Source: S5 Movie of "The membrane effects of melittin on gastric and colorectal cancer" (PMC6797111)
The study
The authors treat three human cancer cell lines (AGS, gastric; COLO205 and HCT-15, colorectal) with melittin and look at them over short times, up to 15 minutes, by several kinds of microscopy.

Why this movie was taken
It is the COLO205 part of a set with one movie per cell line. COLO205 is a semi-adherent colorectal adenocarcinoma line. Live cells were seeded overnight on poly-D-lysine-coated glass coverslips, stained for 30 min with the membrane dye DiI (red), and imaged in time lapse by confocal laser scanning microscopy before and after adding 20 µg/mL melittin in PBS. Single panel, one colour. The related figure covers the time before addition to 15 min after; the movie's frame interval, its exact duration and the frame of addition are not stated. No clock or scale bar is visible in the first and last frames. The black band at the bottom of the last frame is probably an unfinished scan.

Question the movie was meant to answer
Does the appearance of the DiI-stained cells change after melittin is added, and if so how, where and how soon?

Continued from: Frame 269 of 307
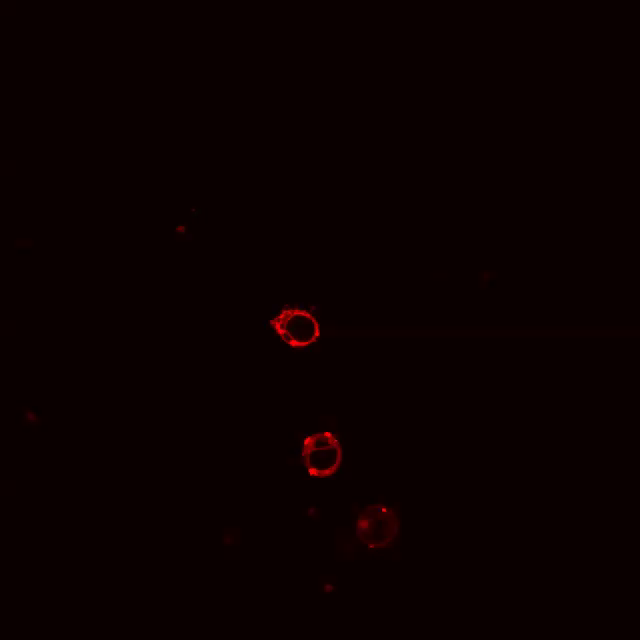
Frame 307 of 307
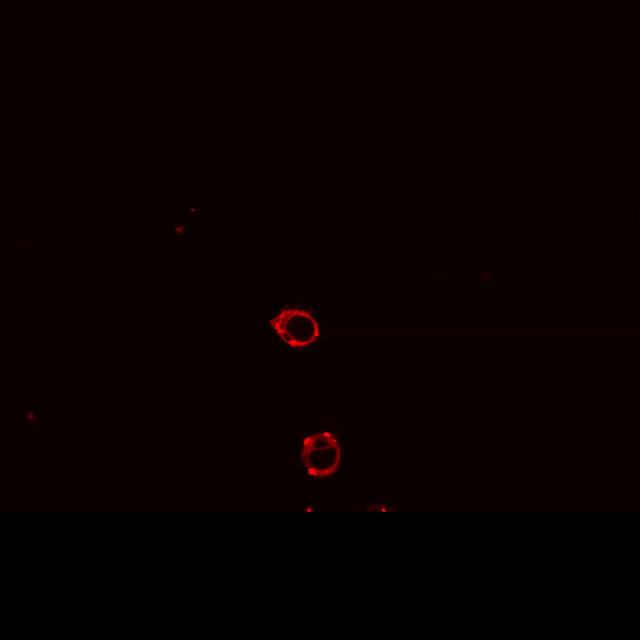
The two attached COLO205 cells end the movie with closed surfaces and only a percent or so of further narrowing, so no late rupture or renewed swelling occurs. The brightly stained cell keeps its pointed flank, beaded fringe and inner membrane gap, but the faint point above the fringe fades, so it was not a growing bleb. The filled cell keeps its dividing membrane and rim spots, without new blebs.

Several specks sharpen in place, most clearly the one below the filled cell, where a small focus drift is more likely than fresh shedding. The dim cell is intact until the unfinished last scan cuts it off, so its disappearance is not lysis.

Overall, early cell loss probably reflects fluid flow. The survivors then widen, the filled one strongly, with enlarged and rounded interiors, develop local surface roughening and one transient bulge, and finally narrow by about a tenth from their widest. The bright cell ends slightly narrower than before the disturbance and the filled one slightly wider. Swelling through a leaky membrane, local loosening from the cortex and later volume loss would fit melittin, but without a control, an addition time or a leakage probe, neither cause nor delay is established, and small pores remain possible.

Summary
COLO205 cells maintain their volume behind a plasma membrane supported by an actin cortex, and DiI reports how their membranes are arranged. Eight cells stay stable through frame 8. Five leave at frame 9 and the bright cell's dim neighbour by frame 10, most likely washed away as peptide is added. A loose dim cell then appears.

The two attached cells look narrower at frames 9–10, then regain almost exactly their original appearance at frame 11, including the bright cell's two flank projections, so those were old structures and the narrowing was a displaced slice. From frame 12 both differ lastingly. By frame 22 the filled cell is about 16% wider in diameter and the bright one about 4%, and their unstained interiors, probably nuclei, are several-fold and twofold larger in area and smoother. Stationary specks stay sharp over frames 12–18 while this proceeds, so swelling is now the favoured reading, although the abrupt step at frame 12 could include a focus change.

The bright cell forms a pointed flank by frame 34 and a fringe by frames 70–120. The filled cell's thin-walled bulge starts faintly around frames 28–34, is a ring by about 70, blurs to a haze by 135 and has nearly vanished by 202–269. After frame 120 all three remaining cells narrow; the two attached ones end about a tenth narrower than at frame 22, with closed outlines. Times in minutes are unavailable.

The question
Largely answered for appearance, not for timing. The DiI-stained cells change after the probable addition at frames 8–9, starting at frame 12. Attached cells first widen, the filled one much more, and their interiors enlarge and round out (frames 12–22). Then local surface changes appear: a point on the bright cell's flank (frames 26–34), its beaded upper fringe (frames 70–120) and the filled cell's temporary bulge. From frame 120 the cells narrow slowly. The fringe and point last to frame 307. The surface changes are patchy, and neither attached cell bursts.

Melittin is a plausible cause. In the study's bright-field movie of the same line with melittin, most round COLO205 cells become paler, granular and visibly larger at different moments, and in its DiI movie of AGS cells a thin-walled bulge also grows and later fades. But only two attached cells can be followed here, focus shifts, and there is no vehicle control. The unstated addition time and frame interval leave the delay unknown, and DiI cannot exclude small pores.

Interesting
1. The attached cells widen by frame 22, then narrow by about a tenth by frame 307. Water entry followed by partial volume loss, through volume regulation or leakage, could explain this. Pore-forming agents can swell cells to colloid-osmotic lysis (PMC6024578), and melittin shrank red cells by about 12% (PMC5571175). Confidence is moderate for swelling, because specks held focus during part of it and the bright-field movie agrees, and low to moderate for volume loss. Z-stacks with a volume dye, a leakage probe and PBS controls would test it, with osmotic protectants to probe pores.

2. The filled cell's bulge disappears while the main cell surface stays closed. The bleb may have retracted as actin reassembled (proposed in PMC4632591), its wall may have failed, or it may have left the slice. Confidence is moderate that it was a bleb, low on how it ended. Imaging labelled actin and plasma membrane in three dimensions, with actin or myosin inhibitors, would distinguish these.

3. DiI-stained membranes inside both cells reorganise: a dividing membrane sharpens in the filled cell, and a gap opens between inner and outer membranes in the bright one. Organelle swelling or nuclear-envelope change is possible; confidence is low because the slice shifts. Nuclear, ER and lysosome markers in z-stacks would identify the compartments.

